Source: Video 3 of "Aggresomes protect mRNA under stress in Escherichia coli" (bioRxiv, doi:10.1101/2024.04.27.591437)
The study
Aggresomes are membraneless, protein-rich droplets known from earlier work to form in E. coli when ATP runs low. The authors use live-cell imaging, modelling and sequencing to ask how mRNA relates to them under stress, for example during exposure to arsenite.

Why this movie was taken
The text groups Videos 1-4 as cells without arsenite, for comparison with arsenite-treated cells. From the listing order, the transcript is probably glpK, but no label confirms this. The mRNA carries an 8-Pepper RNA aptamer tag, which fluoresces with the dye HBC530. Cyan is most likely this mRNA signal. The strain also carries the aggresome marker HslU-mCherry, usually shown in magenta; no separate panel for it is seen. Time-resolved structured illumination microscopy (SIM); one panel, one cell. The yellow dashed line is taken to be the cell outline, as in a figure of the paper. The clock runs from 00:00 to 01:30 over 10 frames, units not stated. The scale bar length is not stated.

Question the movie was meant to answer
How is the labelled transcript distributed in a cell without arsenite, and does this change over time?

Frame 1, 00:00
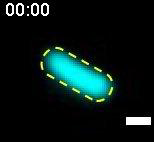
This E. coli rod is expressing an mRNA, probably glpK, that carries eight Pepper aptamers; each aptamer makes the dye HBC530 fluoresce, so the signal should report where the transcript is. Bacteria have no nuclear envelope, so a transcript can be translated while it is still being made, then diffuse with its ribosomes until RNases such as RNase E destroy it, generally within minutes. Earlier work showed that when ATP runs low, proteins condense into aggresomes, membraneless droplets that HslU marks. Arsenite is a stress that can disturb energy metabolism and proteins, and the study asks whether mRNA then joins these droplets. This cell, without arsenite, provides the baseline.

At the start, the transcript is spread through the cytoplasm: the signal runs as one continuous band along the long axis almost to both poles, with no separate focus at a pole or mid-cell. Its fading toward the envelope fits a rounded cell that is thinner at its edges, so it need not mean the RNA avoids the membrane. The simplest reading is a mobile, uncondensed pool. The core looks close to display saturation, however, so small clusters could be hidden, and unbound dye may add some haze. No HslU signal is discernible, but that channel may not be shown, so aggresomes cannot be ruled out.

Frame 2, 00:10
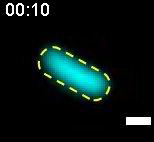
The transcript stays dispersed through the cytoplasm: the Pepper signal still runs as one smooth band between the poles, and no focus has formed. The signal of the whole cell falls by at least 15%, somewhat more toward the poles, so the middle now stands out a little and one half is slightly brighter than the other. Because the loss is spread through the cell and no bright spot gains what the rest loses, the mRNA is probably not gathering into a droplet.

Lower signal need not mean less RNA. Bleaching of the bound dye or a slight focus change could dim the whole cell, while RNase decay outpacing new transcription would look similar; one interval with unstated time units cannot separate them. The dimming does help with the earlier worry about saturation: far less of the core is at its brightest, and no bright cluster emerges from it, although weak or small clusters remain possible. The cell drifts a little. The outline keeps its size because it appears to be one drawn shape moved along with the cell, so it cannot tell us about growth.

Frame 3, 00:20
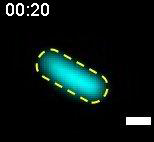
The transcript remains an uncondensed pool spread along the cytoplasm: the Pepper signal is still one broad band reaching toward both poles, without a sharp-edged focus. The dimming nearly stops, with a further fall of about 4%, and this loss lies almost entirely in the half that was already fainter. The middle and the brighter half hold their level, so the signal is now at its most lopsided so far, with one half about 9-10% brighter than the other. Continued bleaching or net RNA decay at the earlier pace would have dimmed the whole cell again, so neither alone explains the two intervals easily.

The mild lopsidedness could mean slightly more mRNA in that half, because diffusing transcripts fluctuate and the nucleoid can bias where they sit, but a slight tilt of the cell would look similar. The bright region grades smoothly into the rest and is much broader than a compact droplet, so it gives no evidence of recruitment to an aggresome.

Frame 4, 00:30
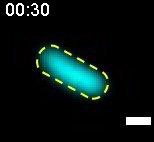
The transcript stays dispersed, and its slight bias toward one half of the cell weakens but does not disappear: the previously fainter half and its pole brighten a little, while the other half holds its level and is still about 6% brighter. A droplet that held mRNA would be expected to keep its bright spot in place, or to move as a compact body; here the broad maximum simply flattens. That fits transcripts free to redistribute by diffusion, although a small change in tilt or focus as the cell drifts would give the same result, so the shift is not proof of RNA movement.

The overall brightness has stopped falling and is within about 2% of the 00:20 level, so there is no sign of steady net loss of the mRNA. The maximum is smooth and elongated, as expected where a rod-shaped cell is thickest, and does not suggest condensation.

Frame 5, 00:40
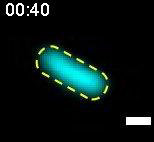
The transcript has not visibly changed its distribution: the Pepper signal remains one smooth band, still slightly brighter in the same half, and no compact focus appears at a pole or elsewhere. Total signal is up by only 1-2%, no larger than the last change, so this step alone does not show mRNA moving, being made or being lost.

A steady pattern does not mean the molecules are still. In fast-growing E. coli, ribosome-loaded mRNA diffuses at roughly 0.02 square micrometres per second [PMC4488752], slow, but enough to cross a micrometre or two within seconds to minutes, so this band is probably the blurred average of many moving transcripts. The frames cannot test that motion, or how fast the RNA is made and destroyed. They do show that, without arsenite, no detectable mRNA-rich droplet has formed by this point.

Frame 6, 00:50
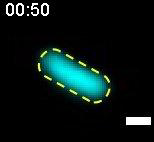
The transcript keeps its dispersed state, and the mild bias toward one half has now largely evened out: the fainter half gains a little while the other holds, so the halves differ by only 3-4% and the two ends are about equally bright. No compact focus forms. Total signal is about 2% higher than at 00:40, a third small gain in a row. Such a slow, smooth evening-out fits diffusing transcripts, but also a cell settling back from a slight tilt as it drifts.

The continued weakness at the poles is informative. In earlier E. coli work, protein aggregates often settle at the poles or at mid-cell, because crowding in the nucleoid hinders their movement [PMC3636022]. This mRNA shows no such polar spot. The band also has no central dip, so the transcript is not obviously excluded from mid-cell, where nucleoid DNA probably lies. However, DNA is not marked, and signal from cytoplasm above and below the nucleoid could fill in a partial exclusion.

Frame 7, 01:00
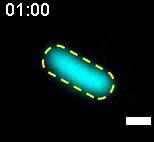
The transcript remains dispersed through the cytoplasm, but its signal now rises clearly: the cell is 8-9% brighter than at 00:50, the largest gain since the early drop, and more of the core is again near display saturation. The rise is spread along the band, including both ends, and no compact focus forms, so it is not mRNA gathering in one place. New transcription, fresh dye entering the cell or better focus could each raise the whole cell in this way, and the signal alone cannot choose among them.

The time units matter here. In fast-growing E. coli a typical message lasts about 5 minutes [PMC4488752]. If the clock reads minutes and seconds, a rise this quick is more easily optical or due to the dye; if it reads hours and minutes, the RNA could have turned over many times and synthesis may have outpaced decay. The cell does not elongate visibly, which would favour the shorter scale in a well-fed cell, but a cell that is not growing would look the same. The units therefore remain open.

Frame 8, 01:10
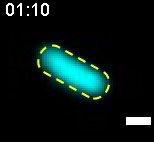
The transcript stays dispersed through the cytoplasm: the Pepper signal remains one smooth band, no compact focus has formed, and the brightness reached at 01:00 holds to within about 1%. The band seems to lean toward one pole because it has drifted slightly more than the drawn outline; the brightness pattern within the band itself has hardly changed. The lean is therefore not mRNA moving toward that pole.

The signal is now above its early low, so bleaching is not severe enough to hide a change in distribution. In other work, cells imaged with HBC530 lost little Pepper signal to a bleaching pulse and regained it almost at once, because bound dye exchanges quickly [PMC12122380]; fresh dye replacing bleached molecules probably helps here too. Without arsenite, most of this mRNA is probably being translated; ribosomes covering a transcript may limit its entry into condensates, as proposed in other systems, but this movie does not show translation.

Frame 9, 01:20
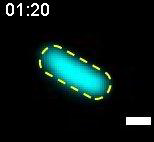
The transcript remains dispersed while its signal climbs again, by about 5%: the Pepper band brightens along the whole cytoplasm, both halves and both ends included, and no compact spot appears at a pole or mid-cell. Because the gain is shared along the cell, it suggests either more tagged RNA or more fluorescence from the same RNA, and not redistribution. The band sits a fraction closer to one long side of the drawn outline, but this offset is too small to suggest mRNA approaching the membrane.

The smooth pattern fits what is known of metabolically active bacteria, where energy-dependent activity helps keep the crowded cytoplasm fluid [PMC13707461], so large particles can move and mix. In earlier work, protein aggregation in E. coli rises as ATP falls [PMC8406143]. This cell's ATP is not measured, so adequate energy is only a probable reason for the dispersed state.

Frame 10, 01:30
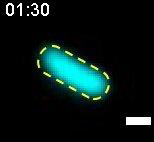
The transcript ends the movie as it began, dispersed through the cytoplasm, and its signal is back to the starting level: the Pepper band gains another 2-3%, is about equally bright in both halves, and shows no compact focus. The return from a low about 18-20% below the start argues against irreversible bleaching or net RNA decay as the main change over the whole clock. Dye exchange, focus, or a shift in the balance of RNA synthesis and decay remain possible, and the movie cannot separate them.

Over the whole clock, then, this cell without arsenite dims and recovers but shows no lasting redistribution. If aggresomes are present, they hold no detectable concentration of this mRNA; without a visible HslU signal, the movie cannot tell whether the droplets are absent or simply not enriched in it. The Pepper signal also follows the aptamer tag, so tagged decay fragments could contribute alongside intact transcripts. A compact focus in arsenite-treated cells would contrast clearly with this baseline, but one cell cannot show how typical it is.

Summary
In this E. coli cell, a transcript, probably glpK, carries Pepper aptamers that make HBC530 fluoresce, so the signal should report where tagged RNA lies. Bacterial mRNA is made, translated and degraded in one shared compartment. In earlier work, low ATP drives proteins into aggresomes; this cell, without arsenite, is a baseline for asking whether mRNA condenses too.

At 00:00 the RNA forms a continuous band along the cytoplasm. The whole cell dims by about 15% at 00:10 and reaches its low, 18-20% below the start, at 00:20, when one half is 9-10% brighter than the other. The bias weakens at 00:30 and has largely evened out by 00:50. The signal climbs gradually, most clearly at 01:00 and 01:20, and by 01:30 is back at its starting level. Full recovery argues against irreversible bleaching or net decay as the main change; focus, dye exchange or changing RNA turnover remain possible. No compact focus appears and the cell does not visibly grow. Mobile, translated transcripts would explain the pattern, but the movie shows neither single-molecule motion nor translation.

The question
Without arsenite, the labelled transcript is dispersed through the cytoplasm, and its distribution does not change lastingly. The movie answers this clearly for this cell at this resolution: the brightest tenth of the cell area holds only 15-18% of the signal throughout. In the study's Video 7, an arsenite cell, that share starts alike at about 15% but reaches 57-75% once foci form, so a strong focus would have been seen here.

It answers only partly for untreated cells generally. There is one cell, the time units are not stated, and near-saturated display, smoothing or unbound dye could hide weak clusters. Videos 1, 2 and 4, also listed as untreated, lack lasting polar foci like those of Video 7 but look patchier. Without a visible HslU signal, this movie cannot show whether aggresomes are absent or present without concentrating this RNA. Nor does it show what arsenite does; the study reports that some transcripts, such as dps, stay dispersed even with arsenite.

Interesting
First, the RNA signal is strong at mid-cell and weak at the poles (00:00, 00:50), whereas in fast-growing E. coli ribosomes are enriched outside the nucleoid [PMC4488752]. The transcript may enter or surround the DNA region, but cell thickness could produce the same pattern. Confidence is low. DNA staining and a freely diffusing protein as a volume control, imaged in 3D, would test this.

Second, the signal dips and slowly recovers, with a lopsided phase around the low point. The untreated cells of Videos 1 and 4 also fluctuate in brightness, so this is more likely optical or due to the dye than a burst of synthesis. It could still be RNA turnover. A constant fluorescent protein imaged alongside would separate them, and bleaching one half of a cell with covalently bound dye would measure RNA mobility without dye exchange [PMC12122380].

Third, the signal is continuous, without separate single-transcript spots. Transcripts may be numerous or blurred by motion, free dye and tagged fragments may contribute, or display smoothing may hide graininess. I am confident of the pattern, not its cause. Untagged cells with dye, single-molecule FISH against the coding region, and rifampicin to stop transcription would distinguish these.

